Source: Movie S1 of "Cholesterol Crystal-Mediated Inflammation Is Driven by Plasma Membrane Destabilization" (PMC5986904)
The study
Cholesterol crystals are deposited in artery walls in atherosclerosis. The authors study how small crystals interact with mouse phagocytes, using cell assays, mutant mice and atomic force microscopy (AFM), in which a crystal glued to a cantilever is brought onto a cell.

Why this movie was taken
To follow a single living cell under constant crystal contact. The cells are bone-marrow-derived macrophages from GFP-transgenic mice, cultured on a glass slide. An AFM tip carrying a cholesterol crystal was moved to touch one cell and held at constant height. The only signal is GFP fluorescence made by the cells (488 nm laser, FITC channel), shown in grey; crystal and tip are not labelled. Single panel, one image every 20 s. The file is an excerpt of a longer recording: the printed clock runs from 01:54:00 to 02:03:40 (h:min:s). Scale bar 10 µm. The frames do not mark which cell is touched.

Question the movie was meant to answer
What happens, if anything, to a macrophage and its GFP signal over time while a cholesterol crystal is held against it?

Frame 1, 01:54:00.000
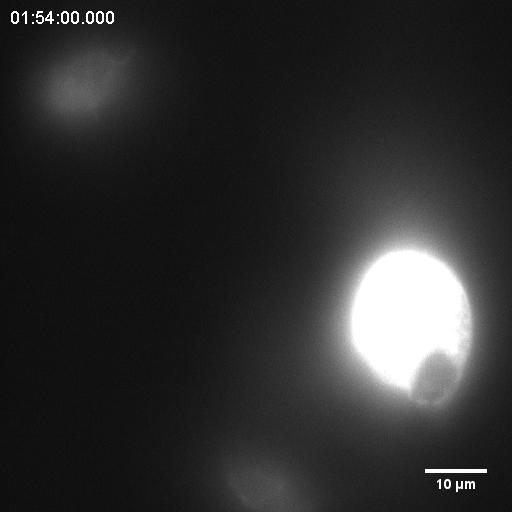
Macrophages are professional phagocytes: receptors and membrane lipids sense a particle, actin pushes membrane around it, and the resulting phagosome fuses with lysosomes. Cholesterol crystals are difficult cargo because they are stiff and poorly digestible. In other work, engulfed crystals damage lysosomes and activate the NLRP3 inflammasome, which can end in gasdermin pores and lysis. Here the crystal is fixed to a cantilever, so the cell can grip it but probably cannot carry it away. GFP, assuming the usual soluble form, fills the cytosol and stays there only while the plasma membrane is intact, so the cell's brightness doubles as a leak test.

At this point, late in the recording, one macrophage still holds a large pool of GFP and so has a largely sealed membrane. Its signal saturates the detector, which could hide a modest early loss. The cell is compact and smooth-edged, about 19 by 25 µm, without visible spreading protrusions. At one margin, a rounded region of 7–9 µm excludes most GFP and is bordered by a thin fluorescent rim. It may be a large vacuole or phagosome, a GFP-poor bleb, or membrane moulded around the unlabelled crystal; this frame cannot separate them. Two neighbours are much dimmer and blurred, through low expression, focus or earlier GFP loss. The bright cell is probably the touched one, but nothing marks it.

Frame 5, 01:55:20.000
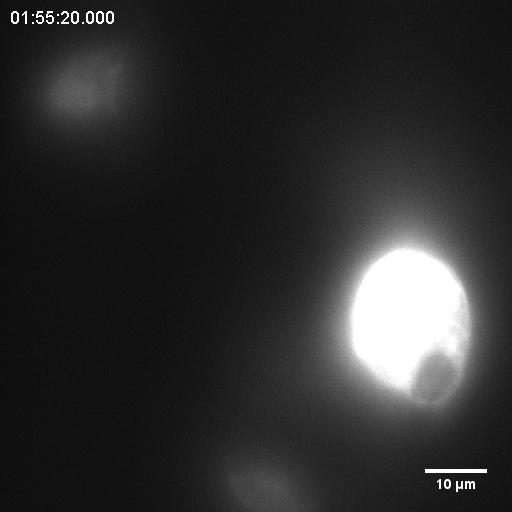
The macrophage still holds its GFP, so its membrane has stayed closed to protein over these 80 s as far as this saturated signal can report. Its width stays at about 19 µm, so it is not yet swelling either. In the last 20 s the flank along the GFP-poor region slips slightly below saturation, but the farther neighbour dims by about 6% in the same image. That points to a flicker in illumination rather than to a leak from one cell. A modest loss inside the saturated centre would still be hidden.

The GFP-poor region keeps its size, position and rim. A newly forming bleb usually expands and retracts within about a minute or two (PMC4632591), so this stability favours a settled vacuole, membrane held against the fixed crystal, or a stalled bleb.

The dim neighbour farther away reshapes a fine projection at its edge. This suggests it is alive and motile, making prior lysis a less likely reason for its dimness.

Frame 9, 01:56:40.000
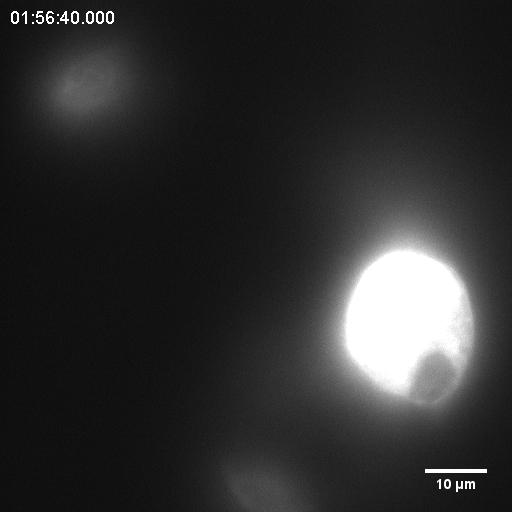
The macrophage is now slowly widening, probably because it is taking up water, while its GFP stays inside. Over these 80 s its width grows steadily from about 19 to just over 20 µm and its flatter flank fills out into a curve, with hardly any change in length. Smooth outward movement on both sides, without ruffles or lamellipodia, fits swelling better than active spreading. Passive flattening or a small focus change could also contribute, since cell height is not seen.

In pyroptotic macrophages studied elsewhere, ions and water enter first and the cell swells for minutes before protein escapes (PMC6294780). That could be happening here, but the cell has not ruptured. The saturated core is as large as before, so no loss of GFP can be measured; the unsaturated fringe along the flank grows only in step with the cell, as expected where a swelling margin is thin. The GFP-poor region holds its place and size, so its own expansion is not driving the widening.

The farther neighbour no longer shows its fine projection, consistent with continuing motility.

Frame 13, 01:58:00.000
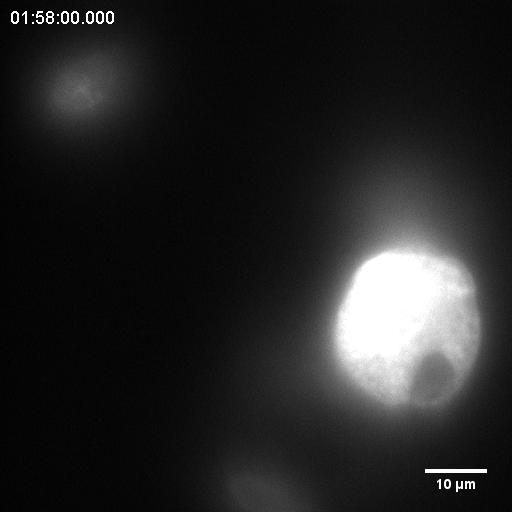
The macrophage keeps swelling, and only in the last 20 s does its GFP signal clearly fall, so protein leakage is probably just beginning. Its width grows steadily from about 20 to 23.5 µm with little gain in length. The saturated zone then shrinks by about 30% in one step and the flank beside the GFP-poor region dims by about 15%, while the neighbours stay level. The thinner margins cross the detector limit first, so this front need not mark the leak site. The recording's black level also shifts at 01:57:20, so saturation before and after that moment cannot be compared directly.

Dilution or flattening could explain much of this dimming. The haze around the cell, a rough measure of its total GFP, has hardly weakened, and the medium farther away is not clearly brighter. Most of the GFP is therefore probably still inside.

The margin beyond the flank now bulges into a shoulder, perhaps where cortical support is yielding. The GFP-poor region still keeps its size and place, so swelling is not simply its expansion. The cell has not burst.

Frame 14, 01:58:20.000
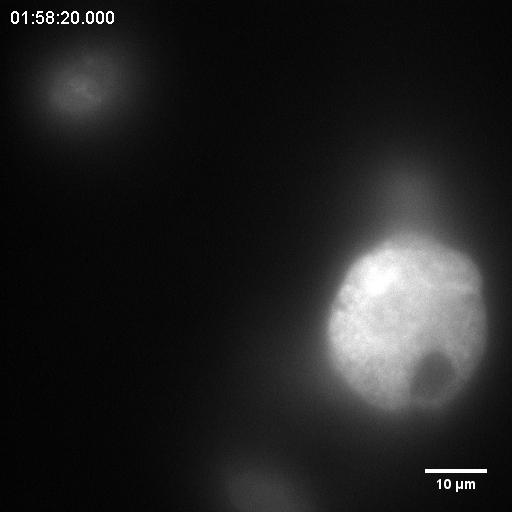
The macrophage is now releasing GFP, so its plasma membrane has become permeable to protein as well as to water. In 20 s the saturated zone shrinks from over a third of the cell to a patch at most about 5 µm across, while the neighbours barely change, so bleaching or weaker illumination cannot explain the drop. At the same time the medium tens of micrometres away becomes slightly brighter although its main light source has dimmed, as expected if freed GFP is spreading out of the cell. Dilution probably contributes to the dimming: the cell widens from about 23.5 to 25.5 µm and, for the first time, lengthens clearly, by 2–3 µm.

The lengthening is at the margin opposite the GFP-poor region, where the edge bulges and softens. Beyond it, the broad glow has narrowed into a blurred column. This may be an out-of-focus bleb, light scattered by the unlabelled tip or cantilever, or GFP streaming out; one frame cannot tell. Most of the outline stays intact and the GFP-poor region holds its place, so failure is probably local rather than a whole-cell burst.

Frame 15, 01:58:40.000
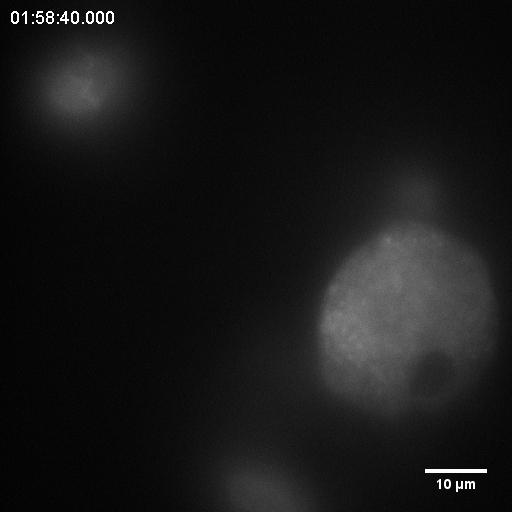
The macrophage is undergoing lysis: its membrane now lets cytosolic protein out fast while the cell keeps swelling. In 20 s its GFP falls to roughly half or less and nothing remains saturated, while both neighbours hold steady, so bleaching or lamp drift cannot explain it. Its outline expands from about 25.5 by 29 to 29 by 32 µm, only about a quarter more area. Spreading the same GFP over that area would dim it far less, so much of it has left the cell. The medium shows where it goes: 30–60 µm from the cell it is brighter than in any earlier frame since the swelling cell began to dim, even though the cell itself gives less stray light.

The cell stays rounded rather than collapsing. In other work, gasdermin pores pass proteins of GFP's size, and NINJ1 later ruptures the membrane (PMC9754625); this movie cannot separate pores from a crystal-made tear. Fine bright grains along one flank are probably GFP held up among organelles.

The GFP-poor region stays put and dark, so little GFP has entered it. The column beyond the far margin keeps its place and fades with the cell, making scatter or out-of-focus cell material likelier than an outgoing jet.

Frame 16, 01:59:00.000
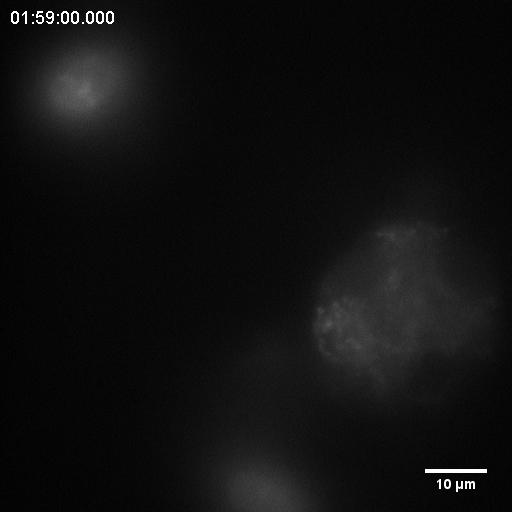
The macrophage has now emptied most of its soluble GFP, which completes its loss of barrier function about a minute after the fast phase began. In 20 s the cell body loses half of its remaining signal, leaving a faint haze at under a fifth of its level at 01:58:00, while both neighbours stay as bright or slightly brighter. The medium's transient glow is already declining, as expected when the supply runs low and freed GFP disperses. GFP can diffuse across such a cell in seconds, so emptying over tens of seconds suggests that membrane openings limited its exit. They may have widened near the end, through NINJ1-type rupture or a spreading tear.

The remaining body stays about 29 µm wide, so swelling has stopped without collapse, probably because cytoskeleton and attachments hold up the corpse. Fine grains and strands stand out in a patch of about 10 µm on the flank and at the far margin. Because they outlast the soluble pool, they are probably organelles with trapped GFP or autofluorescence; in other work, pyroptotic corpses release soluble proteins but retain organelles (PMC10611922).

The GFP-poor region loses most of its contrast because the surrounding GFP has gone, but it remains as a faint rounded compartment brighter than the medium outside. It has therefore not visibly ruptured with the cell. The column also fades without vanishing, in step with the body, again favouring scatter or out-of-focus cell material.

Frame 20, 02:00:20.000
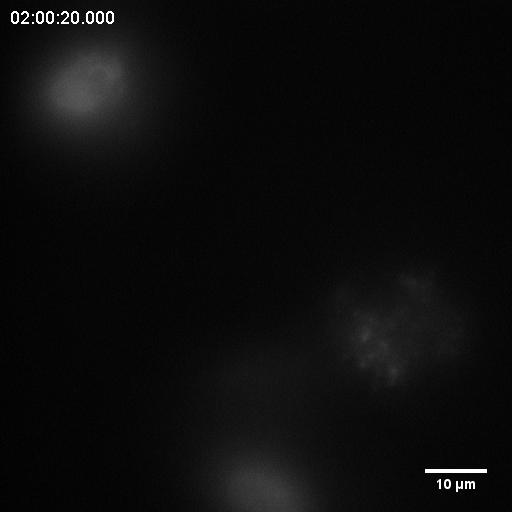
The dead macrophage's remains suddenly lose their raised part, which has probably dropped, torn free or been lifted away by the tip. For the first 60 s the corpse keeps its extent of about 29 µm. Its residual GFP falls during the first 20 s and then levels off, while the medium's glow returns to its resting level, so release is essentially finished. Its margin turns concave between the grainy flank and far margin, as if the scaffold were still pinned at those places, and the faint GFP-poor compartment stays visible at its edge.

Then, within 20 s, the visible remains shrink to about 20–22 µm and lose nearly half of their light, the grains blur, and the GFP-poor compartment is gone. The neighbours become only slightly more blurred and keep all their light, so a focus change alone does not explain this. With its cytosol emptied, the cell should have little ATP for organised contraction, so mechanical collapse or a pull from the tip is likelier than active retraction. What remains may be a lower, blurred layer nearer the glass.

Both neighbours keep their GFP, so lysis remains confined to one cell. The farther one now shows a faint ring about 3 µm wide, perhaps a ruffle or vacuole.

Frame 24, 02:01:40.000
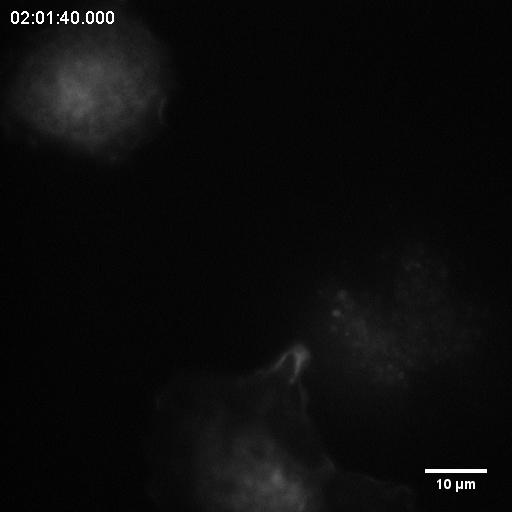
The lysed macrophage stays on the glass as an inert remnant, while its living neighbours keep remodelling their edges. An abrupt refocus before 02:01:00, probably toward the glass, now resolves both neighbours as broad, thin cells, so their spreading is not new and much of their earlier dimness was defocus. At this level the remnant spans about 27 µm, so a wide basal layer had stayed attached when the raised part was lost. The refocus barely changes the total light from the remnant or the farther neighbour and does not restore what disappeared at 02:00:20, which supports a real loss of upper material from the corpse. The remnant's roughly 1 µm grains barely move over the last 40 s, as expected of organelles or debris caught in an anchored scaffold.

The nearer neighbour points a corner toward the remnant, and over those 40 s its bright fold opens from a rod into a hooked loop. This is probably an actin-driven ruffle, where stacked membrane gives a thicker layer of GFP-filled cytosol. The corner does not advance, stopping about 5 µm short, so nothing yet shows attraction to the corpse or engulfment. The farther neighbour also reshapes small edge folds, and both retain GFP.

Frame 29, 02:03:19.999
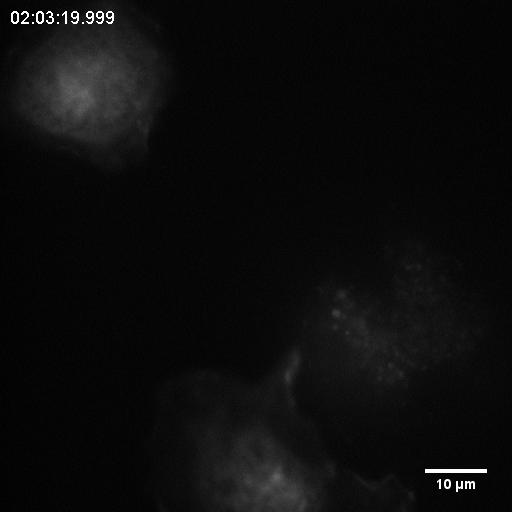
The nearer living macrophage folds up and partly withdraws its exploratory corner beside the corpse, instead of reaching toward it. Over the first 40 s its looped ruffle closes into a compact knob. Over the next minute that knob thins and dims to a narrow strand, while the cell edge beside it turns concave and the tip retreats by roughly 1 µm. This fits a ruffle folding back as actin assembly slows and myosin pulls the edge in. No separate dark-centred vacuole appears, so the closure does not show macropinocytosis. In other work, macrophages can take far longer to engulf corpses, so these minutes neither show nor exclude later clearance.

The farther neighbour moves its edge fold 3–4 µm along its margin and draws out a small corner. Both neighbours retain GFP under the same illumination, so light damage or general toxicity explains the single lysis poorly. The remnant's grains stay in place, consistent with an anchored, inert corpse.

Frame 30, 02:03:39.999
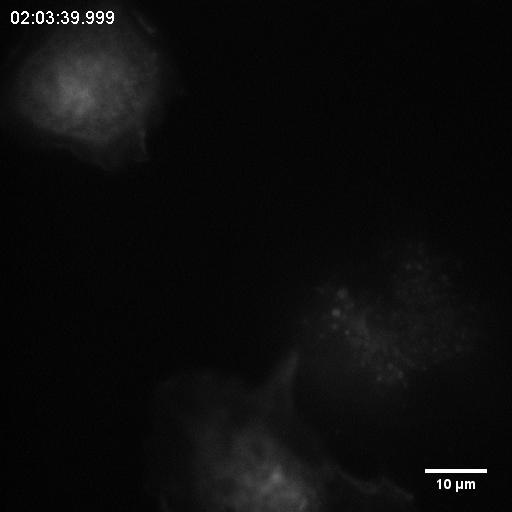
The nearer living macrophage has now reabsorbed its ruffle into the exploratory corner, which finishes the folding-back without a visible advance of its edge on the corpse. In 20 s the bright strand disappears and its place is taken by a dim, even, tapered sheet, while the tip stays within about 0.5 µm of where it was. The stacked membrane has probably flattened as its actin disassembled, though slight refocusing may add to the dimming. Its other free margin also smooths, losing a small peak. A faint, blurred glow in the gap beside the corpse is slightly stronger; it could be an out-of-focus veil of this cell or the focus change, so contact above the focal plane is not excluded.

A dark oval of about 3 µm is clear in this cell's body. It may be a vacuole, but it lies more than 10 µm from the ruffle and was faintly present before, so it is unlikely to be a newly closed macropinosome.

The farther neighbour raises a thin fold of about 4 µm along its outer edge and extends its small corner by 1–2 µm. Both cells keep their GFP, and the corpse's grains stay in place.

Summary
Soluble GFP stays in a macrophage only while its plasma membrane is sealed, so brightness reports membrane integrity. At 01:54:00 one compact macrophage, about 19 by 25 µm, held enough GFP to saturate the detector. From about 01:55:20 to 01:58:00 it widened smoothly to about 23.5 µm, probably by taking up water, with no measurable GFP loss until the last 20 s. Between 01:58:00 and 01:59:00 it lost most of its GFP and swelled to about 29 µm, while the surrounding medium briefly brightened and then cleared, so protein was escaping through the membrane. This is lysis: the emptied body did not shrink into apoptotic fragments but stayed as a grainy remnant. At 02:00:20 it lost nearly half of its remaining light in one step, probably as its raised part fell, tore free or was lifted away. Refocusing by 02:01:00 showed a basal layer about 27 µm wide still on the glass. Two neighbours, now resolved as thin, spread cells, kept their GFP and remodelled their edges until 02:03:40. The nearer one folded back a ruffle beside the corpse without visibly engulfing it.

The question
The movie answers this partly. It clearly shows one macrophage swelling and then losing its GFP within about a minute, late in the recording (01:58:00, 01:58:40 and 01:59:00). The neighbours' retained GFP argues against bleaching, lamp drift or general toxicity. That the crystal caused the lysis is plausible but not shown by this movie alone: neither crystal nor contact is visible, the touched cell is not marked, and there is no bare-tip macrophage. The study's companion movies, one vesicle per condition, support the crystal. A GFP-filled plasma-membrane vesicle under a cholesterol crystal loses most of its GFP within about a minute (13:00–14:00 on its clock) while an untouched one keeps its own. Vesicles under an empty tip, latex bead or silica crystal show no such sudden, selective loss over about two hours. A cholesterol crystal can therefore apparently breach this membrane without a living cell's death programme, although that does not show which route this macrophage took. The first 114 minutes are missing, so a long delay after contact is only inferred from the clock. Saturation hides any early loss, and GFP alone cannot separate gasdermin pores, NINJ1-dependent rupture and a mechanical tear.

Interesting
1. The macrophage widens for more than two minutes before its abrupt GFP loss, whereas the crystal-touched vesicle shows no clear growth first. Ions and water may cross small lesions or pores before protein does, as in pyroptotic macrophages, which swell for minutes before rupture (PMC6294780). Confidence is moderate, because saturation and unseen cell height limit the timing. Unsaturated 3D imaging with a small DNA dye, osmoprotectants of graded size, and Gsdmd- or Ninj1-deficient cells would test this.

2. A 7–9 µm GFP-poor region keeps its place while the cell swells around it, is still dark at 01:58:40, and persists as a faint compartment until 02:00:00. It disappears with the raised part of the corpse at 02:00:20. It could be a vacuole, a phagosome, a stalled bleb, or membrane moulded around the fixed crystal. Confidence that it outlasts the GFP loss is fairly high, but its identity is unknown. Membrane and lysosome dyes with reflection imaging of the crystal would identify it.

3. Grains outlast the soluble GFP and, after the refocus, hold their places in the remnant, which suggests organelles caught in an anchored scaffold; pyroptotic corpses studied elsewhere also retain organelles (PMC10611922). Confidence is moderate. Organelle and actin dyes, with GFP-negative cells to check autofluorescence, would test it; hours of further imaging would show whether neighbours clear the corpse.

